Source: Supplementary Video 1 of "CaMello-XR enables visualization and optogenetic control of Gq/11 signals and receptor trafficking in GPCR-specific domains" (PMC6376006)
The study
The authors build light-activated receptors that carry their own calcium sensor, to switch on Gq/11 signalling and follow calcium and receptor trafficking in cultured cells and neurons. CaMello is mouse melanopsin, a light-activated receptor, with red mCherry in its third intracellular loop and the green calcium sensor GCaMP6m fused to its C-terminus. A second version also carries the C-terminus of the serotonin 5-HT2A receptor.

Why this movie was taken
It is part of the basic test of the untargeted construct. HEK tsA201 cells expressing CaMello (label in frame) are filmed live by confocal microscopy in a single panel. Only the green GCaMP6m channel is shown (brighter when calcium rises near the sensor, which is attached to the receptor). The 476 + 495 nm light that excites GCaMP6m also activates the receptor, so activation and imaging run together. Illumination lasts 60 s; the file is compressed to 35 frames, with no clock or scale bar; exact frame spacing is uncertain.

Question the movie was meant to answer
Does the calcium signal in these cells change during blue illumination, and if so when, where and with what time course?

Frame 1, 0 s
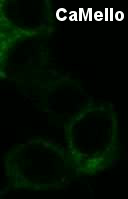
These HEK tsA201 cells appear to be near resting calcium, with the Gq pathway just being switched on. Each expressing cell carries CaMello, a melanopsin whose retinal chromophore isomerises in blue light. The active receptor should engage Gq/11, which turns on phospholipase Cβ; this cuts PIP2 into diacylglycerol and IP3, and IP3 opens receptor channels on the ER so that stored calcium floods the cytosol. GCaMP6m on the receptor's C-terminus faces the cytosol and should brighten as that calcium arrives. The imaging light is also the stimulus, so this frame is at best the earliest moment of activation, not a true dark baseline.

The sensor gives a weak signal in rims around large dark interiors, which are probably mostly nuclei, as expected for a membrane-tethered protein kept out of the nucleoplasm. The rims probably combine plasma membrane with ER, which this resolution cannot separate. One lower cell has a brighter patch beside its dark interior, possibly receptor in ER or Golgi, and the cells at the upper left edge are brighter than a barely visible cell in the middle. Those differences could reflect expression level as much as calcium, so the informative comparison will be each cell against itself over time.

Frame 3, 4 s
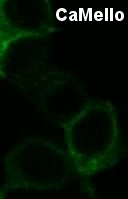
The lower-right cell has begun its calcium response ahead of most of its neighbours. Between about 2 and 4 s, GCaMP6m brightens around nearly its whole outline, about 1.5-fold at the outer rim, and in the extension beneath it. The border of the upper-left cells also rises, by about a third, while the lower-left cell and the faint middle cells hardly change. A lag of seconds fits Gq signalling, since PLCβ must make enough IP3 to open ER channels and GCaMP6m must then bind calcium.

The cells stay in place and only some brighten, so a change of focus or display gain would not easily explain it. A rise around the whole outline fits calcium spreading through that cell's cytosol after IP3-driven release, although this sensor cannot separate release from entry. The responding cells were the brighter ones at the start, so more receptor may bring a cell to its release threshold sooner. The lower-right cell's perinuclear patch rises little, perhaps because receptor there carries immature or poorly responsive sensor.

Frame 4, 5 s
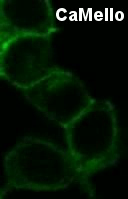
Calcium now rises abruptly in the cells that were quiet at 4 s, so the response has begun cell by cell within about two seconds. The central cell's GCaMP6m signal roughly triples in this single step and the other middle cell's more than doubles, including the diffuse signal across its interior; the border between them gains nearly fourfold. The lower-left cell rises by about half, and its lower rim doubles. The upper-left border climbs further, while the lower-right cell, already bright, gains little more.

This staggered, step-like pattern fits regenerative release from IP3 receptors once each cell passes its own threshold. HEK-293 cells respond to another Gq-coupled agonist in a similar all-or-nothing way, with a lag that shortens as stimulation increases (PMC11011116). The central cell's perinuclear patch brightens about threefold, probably receptor in ER or Golgi reporting cytosolic calcium. So the middle cells did carry CaMello and had looked dim partly because their calcium was low. Shared borders stand out because two membranes lie together there, so they need not be calcium hotspots.

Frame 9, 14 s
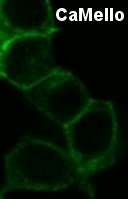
The cells hold the raised calcium as a plateau, with no new spike, wave or oscillation. From 5 to 14 s the GCaMP6m signal stays within a few per cent of its new level in the upper-left, middle and lower-right cells. The lower-left cell was slowest to finish, gaining slightly until about 9 s before it too levelled off. Compared with the first frame, whole cells are now about 1.6 to 3 times brighter, with the largest relative gain in the central cell, which began dimmest.

A plateau this early suggests that calcium delivery and removal by SERCA and plasma-membrane pumps are roughly in balance. In CHO cells with a Gq-coupled muscarinic receptor, the first rise comes mainly from the ER and the sustained phase from calcium entry (PMC3599152); the same may apply here, but this movie does not separate the sources. The sensor could also be near saturation, since GCaMP6m binds calcium tightly (apparent Kd about 160 nM, PMC5300113), which would hide changes above the plateau. The steady rims show no sign of net receptor loss from the surface.

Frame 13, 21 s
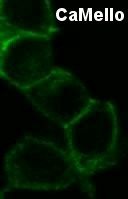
The cells still hold the calcium plateau after about 21 s of light, with no second rise, wave or oscillation. From 14 to 21 s the GCaMP6m signal in each cell changes by only a few per cent. At 21 s the border between the two upper-left cells looks straighter and dimmer while the lower-right cell looks patchier and crisper; that mixed change is probably an image refresh, not cell movement or a calcium step.

The persistence means that receptor activity has not been shut off strongly so far, or that calcium is still above the range in which GCaMP6m can report a fall. In other work, mouse melanopsin in HEK293 cells gave a population calcium response that peaked at about 15 s and then declined as the phosphorylated C-terminal tail recruited β-arrestin (PMC4234672). The fused sensor on CaMello's tail might weaken that shut-off, but this is a guess. The receptor-bearing rims persist, so there is no clear sign of internalisation.

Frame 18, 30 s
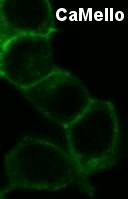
The cells remain well above their starting calcium signal halfway through the illumination, but the plateau begins to sag slightly. From 21 to 30 s GCaMP6m across the field falls by about 3%, a change too gradual to see between successive frames. No cell spikes and no wave passes between neighbours. The upper-left border regains its curve by 23 s, so its straightening at 21 s was not lasting membrane movement.

Half a minute with most of the gain intact suggests continuing Gq signalling and calcium supply nearly matching removal by pumps. The small loss could be early receptor shut-off, partial emptying of the stores or sensor bleaching. The lower-right cell's outer edge starts to move slowly outward while its rim stays bright, which could be spreading or membrane movement and need not be a calcium effect. CaMello remains in the rims, with no clear new puncta suggesting internalisation.

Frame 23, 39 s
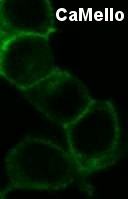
The cells keep most of their calcium response after about 39 s of light, while the plateau continues to decline slowly. Between 30 and 39 s the GCaMP6m signal falls by another 2–3% across the field, with no spike, wave or abrupt return toward the starting level. The upper-left border and the lower-left cell dim slightly, while the central cell's perinuclear patch and the lower-right cell hold nearly steady.

Bleaching should remove a similar fraction from similarly lit cells, so the unequal losses hint that calcium or receptor activity is falling a little in some cells, though focus and membrane movement could contribute. Partial melanopsin shut-off or slower calcium entry would fit. The lower-left cell's outer edge draws in slightly while the lower-right cell's outer edge stays displaced outward, so the cells are moving gently as they signal. CaMello still outlines them, with no clear new puncta to suggest internalisation.

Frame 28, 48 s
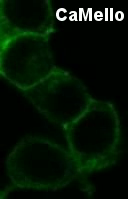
The cells still signal well above their starting level at about 48 s, with calcium drifting down unevenly. From 39 to 48 s the whole-field GCaMP6m signal falls by about 4–5%, leaving it roughly a tenth below the early plateau. The upper-left cells and the lower-left cell lose most, while the lower-right cell is nearly unchanged. The bright upper-left border dims at 42 s, partly recovers by 44 s and is lower still at 48 s; the sudden dip is probably an image refresh, but the decline continues through it.

The slow loss fits partial desensitisation or bleaching on top of a largely sustained response. Continued melanopsin activity, with calcium entry nearly balancing the pumps, would keep the signal this high, though the movie measures neither. A small spot on the central cell's upper edge looks sharper from 42 s; it could be a membrane fold or receptor cluster, but its sharpening coincides with the refresh and is not evidence of internalisation.

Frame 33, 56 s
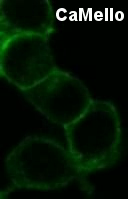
The cells hold a slightly lowered calcium plateau from 48 to 56 s, with no late rise, wave or further clear fall. The whole-field GCaMP6m signal stays within about 1% and remains well above the first frame in every cell. The central cell's perinuclear patch looks slightly fuller by 56 s, but its surface rim does not rise clearly with it, so this is weak evidence for fresh store release.

Calcium supply and removal therefore appear close to balance again, after limited loss from the early plateau. Sustained melanopsin signalling with calcium entry would explain this, and a sensor held near saturation would also make the signal look steady. The spot on the central cell's upper edge has softened by 56 s, so it was not a stable receptor cluster. CaMello still outlines the cells, without visible net internalisation.

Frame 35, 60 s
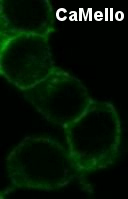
The cells finish the minute of light with most of their calcium response still present, so continued activation has produced neither a late release nor a full shut-off. From 56 to 60 s the GCaMP6m rims and shared borders persist; the upper-left border softens a little, and the central cell's perinuclear patch looks spottier without a clear cell-wide rise. The spots could be receptor in ER, Golgi or vesicles, but one frame cannot show internalisation.

Across the movie the cells rose one after another within about 2–5 s, then lost only about a tenth of the plateau signal, least in the lower-right cell and most in the upper-left ones. This fits rapid Gq-driven release followed by a sustained phase, probably maintained by calcium entry, with slight desensitisation or bleaching. The gain cannot be put down to focus or display scaling alone, because neighbouring cells brightened at different times against a constant background. A dark baseline, the mCherry signal and a Gq-blocked control would show how much is receptor-driven.

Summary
CaMello couples light to calcium in one protein: blue light activates melanopsin, which should engage Gq/11 and PLCβ, and the IP3 made should open ER calcium channels. GCaMP6m on the receptor's C-terminus reports calcium on the cytosolic side of whichever membrane holds the receptor. For the first 2 s the HEK tsA201 cells gave weak, steady signal in rims around dark, probably nuclear, interiors. The lower-right cell and the upper-left border began to brighten by about 4 s; the two middle cells and the lower-left cell followed almost all at once by about 5 s. Whole-cell signal rose about 1.6- to 3-fold. The plateau then lasted to 60 s, sagging by about a tenth, mostly between 20 and 48 s, with no oscillation, wave or late release. The simplest reading is cell-by-cell Gq-driven release, then a sustained phase in which calcium entry nearly matches removal by pumps. Release and entry were not measured separately. CaMello remained in the rims, without clear net internalisation.

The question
Yes: the calcium signal rises within about 2–5 s of the first frame, at plasma membranes, cell–cell borders and some perinuclear cytoplasm, and largely persists to 60 s with a slow, small decline. The 2, 4 and 5 s frames show the staggered onset; 14, 30, 48 and 60 s show the plateau. Neighbours brighten in different frames while the background stays constant, so focus, display gain or compression alone does not explain it. The companion CaMello-5HT2A movie starts at a similar time but loses most of its gain under the same light, so a sustained signal is not inevitable with this imaging. Exact latency, recovery after light and dependence on Gq cannot be judged: frame spacing is uncertain, the imaging light is the stimulus and no unresponsive control is shown. The sensor's high calcium affinity may hide changes at the plateau, and fold changes depend on unknown display scaling.

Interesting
1. The lower-right cell's perinuclear patch barely brightens while its rim gains over 1.5-fold, yet the central cell's patch triples. Internal receptor in the first cell may be immature, with poorly responsive sensor, or already calcium-saturated. Confidence is moderate for the difference, low for the cause. Ratioing GCaMP6m to mCherry, then adding ionomycin, would test sensor responsiveness.

2. The response is sustained here, whereas the single CaMello-5HT2A cell shown peaks at about 12 s and loses half its gain by about 25 s. Mouse melanopsin in HEK293 cells normally peaks near 15 s and then declines through tail phosphorylation and β-arrestin (PMC4234672). The fused sensor may hinder that shut-off in CaMello, and the 5-HT2A tail may restore some desensitisation; with so few cells, expression level or sensor saturation could also explain it. Confidence is low for the cause. β-arrestin recruitment, more cells, an Orai blocker and a lower-affinity red calcium dye would separate these.

3. Some cell outlines shift slowly: the lower-right cell's outer edge moves outward by about 5% of the cell's width, mainly after 15 s, while the lower-left cell's outer edge draws in. Gq can act through RhoA on cortical tension, but ordinary motility or focus drift is as likely. Confidence is low. A membrane dye, z-stacks, unilluminated controls and ROCK inhibition would test it.

